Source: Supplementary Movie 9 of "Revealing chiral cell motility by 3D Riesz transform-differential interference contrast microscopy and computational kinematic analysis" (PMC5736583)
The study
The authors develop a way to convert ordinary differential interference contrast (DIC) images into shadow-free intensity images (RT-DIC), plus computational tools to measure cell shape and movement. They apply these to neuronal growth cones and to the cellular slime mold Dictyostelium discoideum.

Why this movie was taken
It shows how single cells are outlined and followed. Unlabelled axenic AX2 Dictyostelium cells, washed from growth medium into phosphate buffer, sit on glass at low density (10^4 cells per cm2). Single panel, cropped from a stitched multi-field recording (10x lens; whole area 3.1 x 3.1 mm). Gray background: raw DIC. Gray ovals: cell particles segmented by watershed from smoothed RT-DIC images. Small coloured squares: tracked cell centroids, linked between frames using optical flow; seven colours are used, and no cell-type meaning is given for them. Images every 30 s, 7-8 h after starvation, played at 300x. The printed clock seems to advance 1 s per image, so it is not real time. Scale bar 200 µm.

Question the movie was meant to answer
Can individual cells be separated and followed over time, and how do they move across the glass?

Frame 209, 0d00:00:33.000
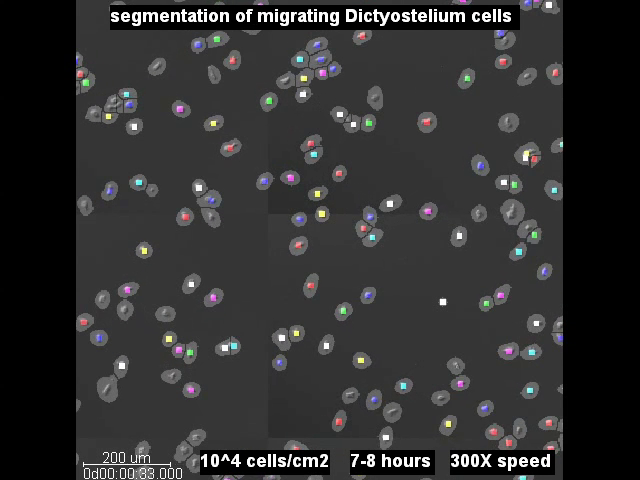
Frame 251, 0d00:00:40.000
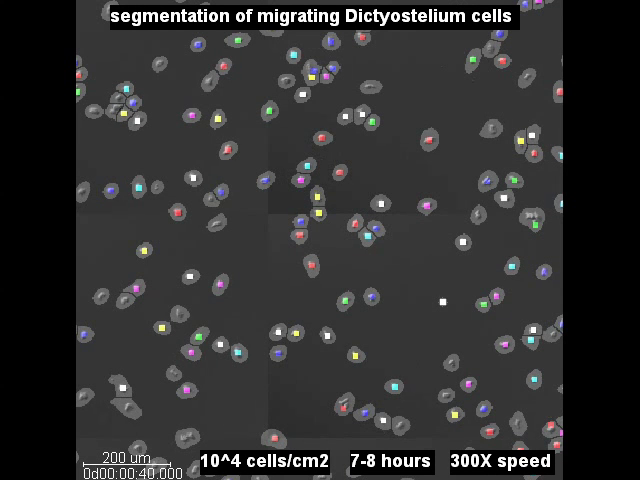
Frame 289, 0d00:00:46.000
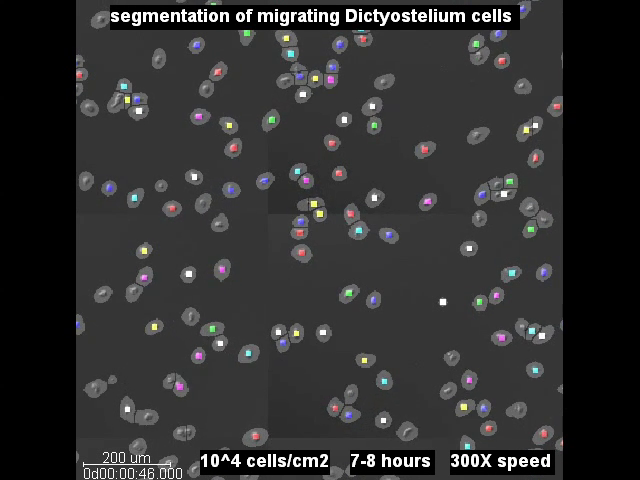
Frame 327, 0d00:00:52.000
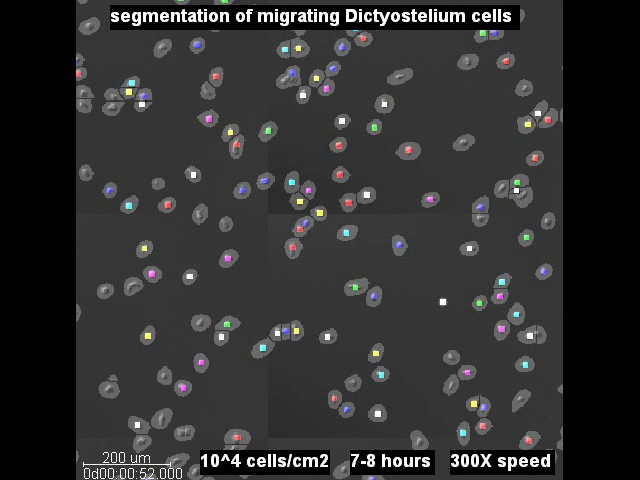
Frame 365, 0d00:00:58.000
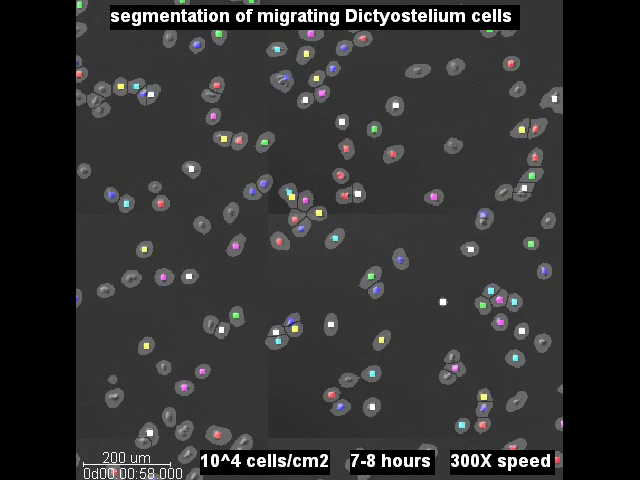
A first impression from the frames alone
A resting amoeba starts to travel after being met by a crawling one, and the touching pair moves off together while turning. An unmarked amoeba stays within roughly 15-20 µm from 0:33 to about 0:54. A marked amoeba crawls down to it and touches it near 0:50-0:52. The two then move as a touching pair, sometimes under one outline with two bodies, toward the lower right by roughly 70 µm until 1:16 (about 6-7 µm/min). The incoming cell starts above its partner and ends beside it, so the pair turned by about 90 degrees. A third amoeba follows from above and reaches the rear member as the first cell leaves. The notes treat this only as a merged outline that reopens. The timing suggests, but does not prove, that contact or a local signal mobilised the resting cell. Weak adhesion or towing by the active cell is also possible, as is coincidence.

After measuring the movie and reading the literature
A paused amoeba moves while another overlaps it
One slime-mould cell that had been nearly still for ten minutes moved about 55 µm while a crawling cell overlapped or touched it and then stopped, but across the movie paused cells that were met did not set off detectably more often than paused cells left alone.

No test of cause could be run: the files hold no adhesion mutants or unmarked close-ups of this event. What follows is one cell seen in detail, plus a survey of its field.

The event is real in that one cell. A small unmarked amoeba below the tile seam drifted about 10 µm in 10.5 min. A marked amoeba touched it by frame 301. The two came to share one outline, and the quiet cell then travelled about 55 µm in 9 min. The incomer went from above its partner to its right side, a turn of about 110 degrees, and a third cell arrived as it departed.

Three details change the meaning. The quiet cell stayed nearly put for about five minutes of touching. It stopped again as its partner pulled away. And earlier it had stayed motionless beside a touching neighbour, then moved about 39 µm after a much larger cell overlapped it, then paused. Both bouts, 2 of 2, came with overlap, but this is one cell.

Does contact start paused cells in general? Not detectably. Among 127 starts in 139 tracks, 85 occurred without overlap. The start rate under any contact was 1.03 times that without (0.73-1.45); under overlap it was 1.25 times (0.85-1.75), so a modest overlap effect is not excluded. In a matched comparison 31% of 42 contacted slow cells moved over 35 µm in ten minutes, against 41% of 44 left alone. Fast partners and close overlap gave no gain. Contacted cells did not adopt the partner's heading (n=18), and touching pairs co-moved no more than near neighbours.

Against my reading, the source reports higher speed in contact in 8 of 8 cultures, opposite to my 2-min estimate. Against carrying as a rule, 0 of 77 moving cells that lost contact stopped.

My inference is stop-and-go crawling that coincided with overlap, perhaps with passive carrying; the two are not separated. Carrying is plausible because substrate adhesion falls during development and amoebae carry beads.

The source's Fig. 6 and Supplementary Fig. 7 and Tables 5-7 do not show the event or analyse start-up. The nearest paper opened is contact following in mutant Dictyostelium. What is left as new is an anecdote. Low interest.

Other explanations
1. Contact mobilises a resting cell, as a general effect: about 8%. For: timing in U (2 bouts, 1 cell); overlap rate ratio 1.24-1.32, intervals including 1. Against: contact rate ratio 1.03 and no gain in the matched comparisons; U stayed still under the green neighbour's touch and for about 5 min of B's touch; it stopped as B left.

2. Passive carrying or towing by B: perhaps 25% for this one event, included within the 70%. For: U moved with B and stopped as B left; substrate adhesion falls about tenfold by 6 h of development (PMC4172474); amoebae carry 20 µm beads at about 4 µm/min (PMC6364505). Against: in its first bout U moved away from the large cell. Stopping on separation is not general: of 77 moving cells that lost contact, 0 moved under 10 µm in the next 5 min, against 9 of 176 alone and 12 of 119 that stayed in contact. U's stop is not among those 77 by construction if the follower kept it in contact.

3. Shared chemotactic cue: about 12%. For: neighbours out to 45 px already align, cosine about 0.3. Against: U stopped while B went on.

4. Identity swap or outline artefact: about 10%. For: bodies overlap at frames 345-419 and the mark follows optical flow. Against: two highlights are visible in most merged images and B stays upper or right.

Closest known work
Nearest: PMC7213982 (opened, passages), contact following locomotion in mutant (KI) Dictyostelium after two-cell collisions (136 KI collisions), reduced in tgrB1 nulls. Same: meeting followed by joint travel. Different: mutant cells on agar, single-file following; here wild-type-like AX2 on glass, the pair turns side by side and one member stops.

PMC6364505 (opened, passages): amoebae carry stationary beads. Same: a still object moves after being met. Different: cargo is a bead.

PMC4172474 (opened, passages): adhesion to substrate falls about tenfold in early development; no cell-cell carrying.

PMC5736583 (source, opened in passages): contact versus free speed; no start-up analysis.

Left as new: one anecdote of a paused cell moving during overlap and stopping afterwards, cause unknown. Searches (titles and abstracts only) gave no direct match.

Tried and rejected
First segmentation gave no output; a background-subtraction version merged touching ovals; replaced by seeded watershed and linear assignment. The green/blue pair left of the marker was considered and rejected: both cells are marked and part upward. Tests that did not support mobilisation: five slow-cell settings, fast partners, four overlap settings, heading alignment, neighbour co-motion, start rates (ratios above 1 but intervals include 1). A general stop-on-separation rule was tested and not found (0 of 77 stopped). U's later fate is not claimed because it overlaps the follower at frames 541-553.

